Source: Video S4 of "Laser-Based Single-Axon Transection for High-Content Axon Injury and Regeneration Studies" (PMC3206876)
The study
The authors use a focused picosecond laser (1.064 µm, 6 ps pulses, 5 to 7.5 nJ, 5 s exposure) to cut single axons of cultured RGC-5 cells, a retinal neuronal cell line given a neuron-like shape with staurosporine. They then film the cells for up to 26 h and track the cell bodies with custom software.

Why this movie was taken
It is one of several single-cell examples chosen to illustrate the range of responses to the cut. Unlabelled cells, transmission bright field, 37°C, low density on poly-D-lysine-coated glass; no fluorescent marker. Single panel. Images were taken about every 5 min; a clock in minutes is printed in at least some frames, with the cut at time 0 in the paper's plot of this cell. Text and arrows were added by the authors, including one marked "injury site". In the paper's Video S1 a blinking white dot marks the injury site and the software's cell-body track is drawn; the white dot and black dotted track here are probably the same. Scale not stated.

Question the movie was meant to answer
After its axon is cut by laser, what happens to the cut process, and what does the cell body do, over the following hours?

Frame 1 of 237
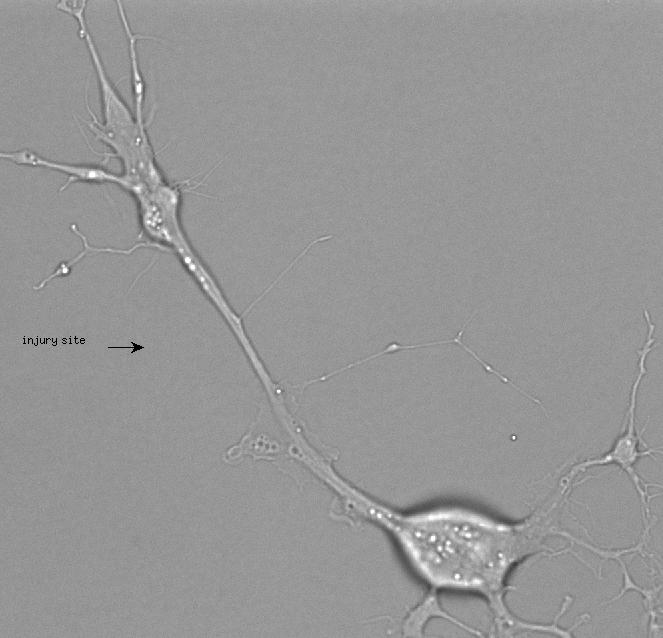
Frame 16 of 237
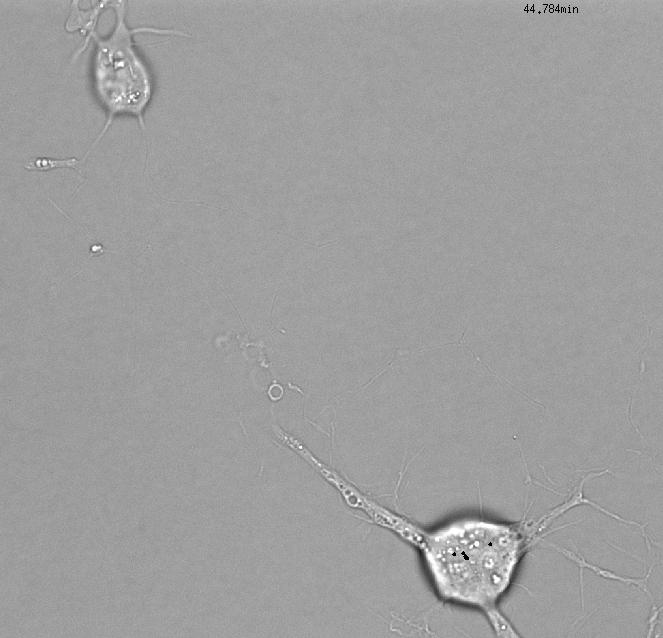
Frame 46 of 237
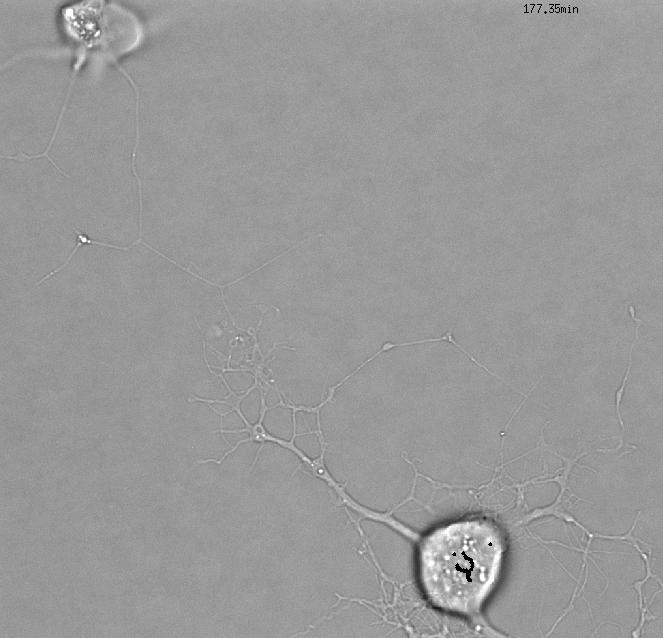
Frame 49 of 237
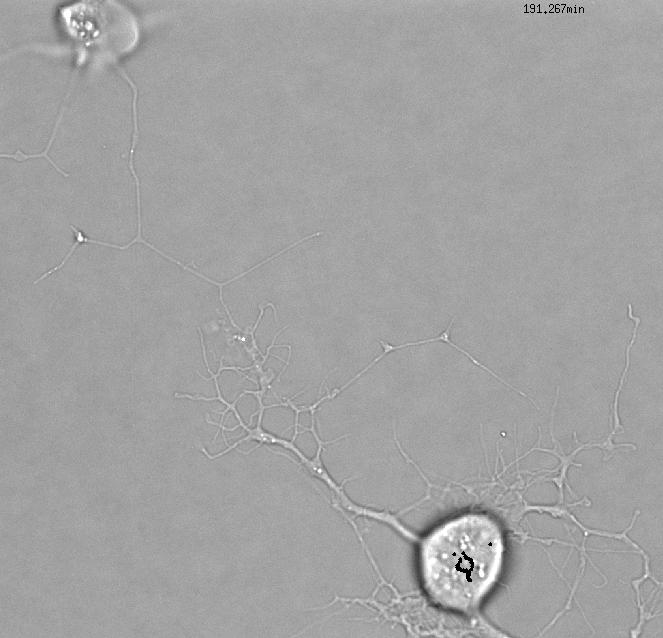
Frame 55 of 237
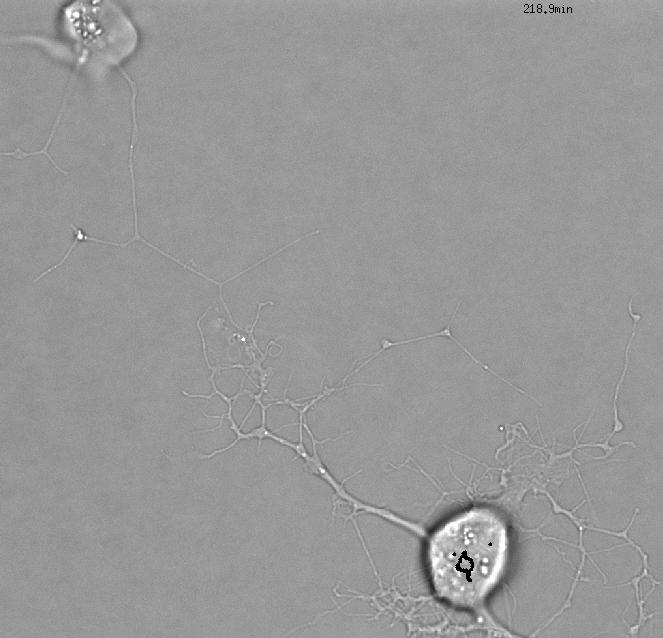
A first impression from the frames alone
A collapsed branch is rebuilt on its old path with the same two nodes. Seen: the beaded branch present before the cut has a swelling and an angular node. After the cut it thins to a barely visible thread (frames 14-27), and faint thickenings remain at almost the same two places. By frames 41-49 it is thick again with nodes there, and they last for hours. Inference: the branch emptied without being lost, and adhesive points on the glass or a surviving membrane tube kept its geometry. Some apparent regeneration after axotomy may then be refilling of a retained scaffold, which is much faster than new growth and would inflate regrowth scores.

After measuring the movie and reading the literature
A thinned nerve branch recovers along its old thread
In one cultured nerve-like cell whose axon was cut, an uncut side branch faded to a barely visible thread that stayed in place, and by about two and a half hours it was thick again along most of the same line and through the same two swellings.

Before the cut, this cell carries a thin beaded branch on the cell-body side of the injury, with a swelling (N1) and an angle (N2). The first reader thought it collapsed to a thread and was rebuilt on its old path with the same nodes. Counted on this one branch, the central part holds and the rest needs narrowing.

What went against it comes first. The microscope refocused at each visit, and the branch can look thick in frame 28 and faint in 27 and 29, so part of the apparent emptying is optical. The limb joining N1 to the axon is on a new line: as the axon shrank it swung about N1. I had also thought that recovery moved outward limb by limb; counted, the full order holds in only 6 of 19 frames and I withdraw it. The outermost limb is above background in only 2 of 7 frames 32-38, so it may have been lost and regrown.

What remains: between N1 and N2 a thread beats all nine empty-glass traces in 26 of 27 frames from 12 to 38, and 25 of 27 with a second set of nulls. The nodes end about 7-8 and 1-3 px from their pre-cut places relative to a nearby particle, about 1.4 um or less. N1 changes from a filled bead to a faint ring on the same side of focus, so some thinning is probably real. Thickening begins by frames 24-28, earlier than stated; the limb next to the cell leads N1-N2 in 17 of 19 frames, though filopodia may add to its score, and N1-N2 and the inner far limb rise together at frame 39, when focus also changes.

A retained strand held at fixed contacts is the best account. Whether it is a membrane tube, and whether cytoplasm refills it, is untested. One process in Video S2 looks similar by eye, 1 of 4 movies.

The paper shows this cell only as a body track in Fig. 3; none of Figs 1-7 or File S1 mentions the branch. The cell was scored non-regenerative and the branch was never cut, so a warning about inflated regrowth scores does not follow. Regrowth along retained retraction fibres after collapse is already described (PMC3705140). This is a modest new example of known behaviour.

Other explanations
1. Focus alone. For: single-frame jumps at 28, 33, 39, dips at 66, 90, 95 shared with other structures; several limbs come up together at 39. Against: filled bead becomes ring on the same side of focus (11 v 17-21), though depth is not matched exactly. As sole cause about 0.15.
2. New filopodia following a matrix or adhesive track after real loss. For: filopodia from the stump join the near limb in 14-25; outer far limb above nulls in only 2/7 frames 32-38. Against for N1-N2: thread detected in 26/27 frames. About 0.1 for N1-N2, 0.35 for the outer far limb.
3. Chance regrowth in the same place. Against: both nodes, span and angle recur, with thread detected between. Under 0.03.
4. Axon regeneration. Against: the branch was not cut; it lies on the cell-body side of the injury arrow.

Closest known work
Nearest: PMC3705140 (opened at matching passages), growth-cone collapse in NG108-15 cells. It lists 're-growth along neurite remnants (retraction fibers)' among neurite fates after collapse or retraction, citing brain-slice work nearby, and describes retraction fibres as actin-filled membrane tubes still attached to the substrate. Same: retained strand, fixed contacts, regrowth along it. Different: growth-cone tip, not an uncut side branch near a laser cut. Left as new: only the setting, and N1 acting as a hinge, in one cell.
PMC7614879, PMC7521479 (abstracts only): retraction fibres as memory of interphase shape in dividing cells.
PMC6890775 (opened at matching passages): light-induced retraction and regrowth of neurites in N2a; no retained path in the passages read.

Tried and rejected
Outward refilling wave over four limbs: counted and dropped (6/19 in full order; N1-N2 ahead of inner far limb in 10/19; in frames 12-21 the near limb is weaker than N1-N2 in 9/10). Straight-line N1-N2 profile: too sensitive to curvature. Upper-left debris spot as second drift mark: jumps by many px. Particle contrast as focus gauge: gives only the side of focus. N1/debris ratio: debris itself changes. S2 overlay: no fiducial, by eye only. Second S4 process on the right: thread recurs but its thick base is re-formed with altered shape. Inflated regeneration scores: the authors scored this cell non-regenerative.

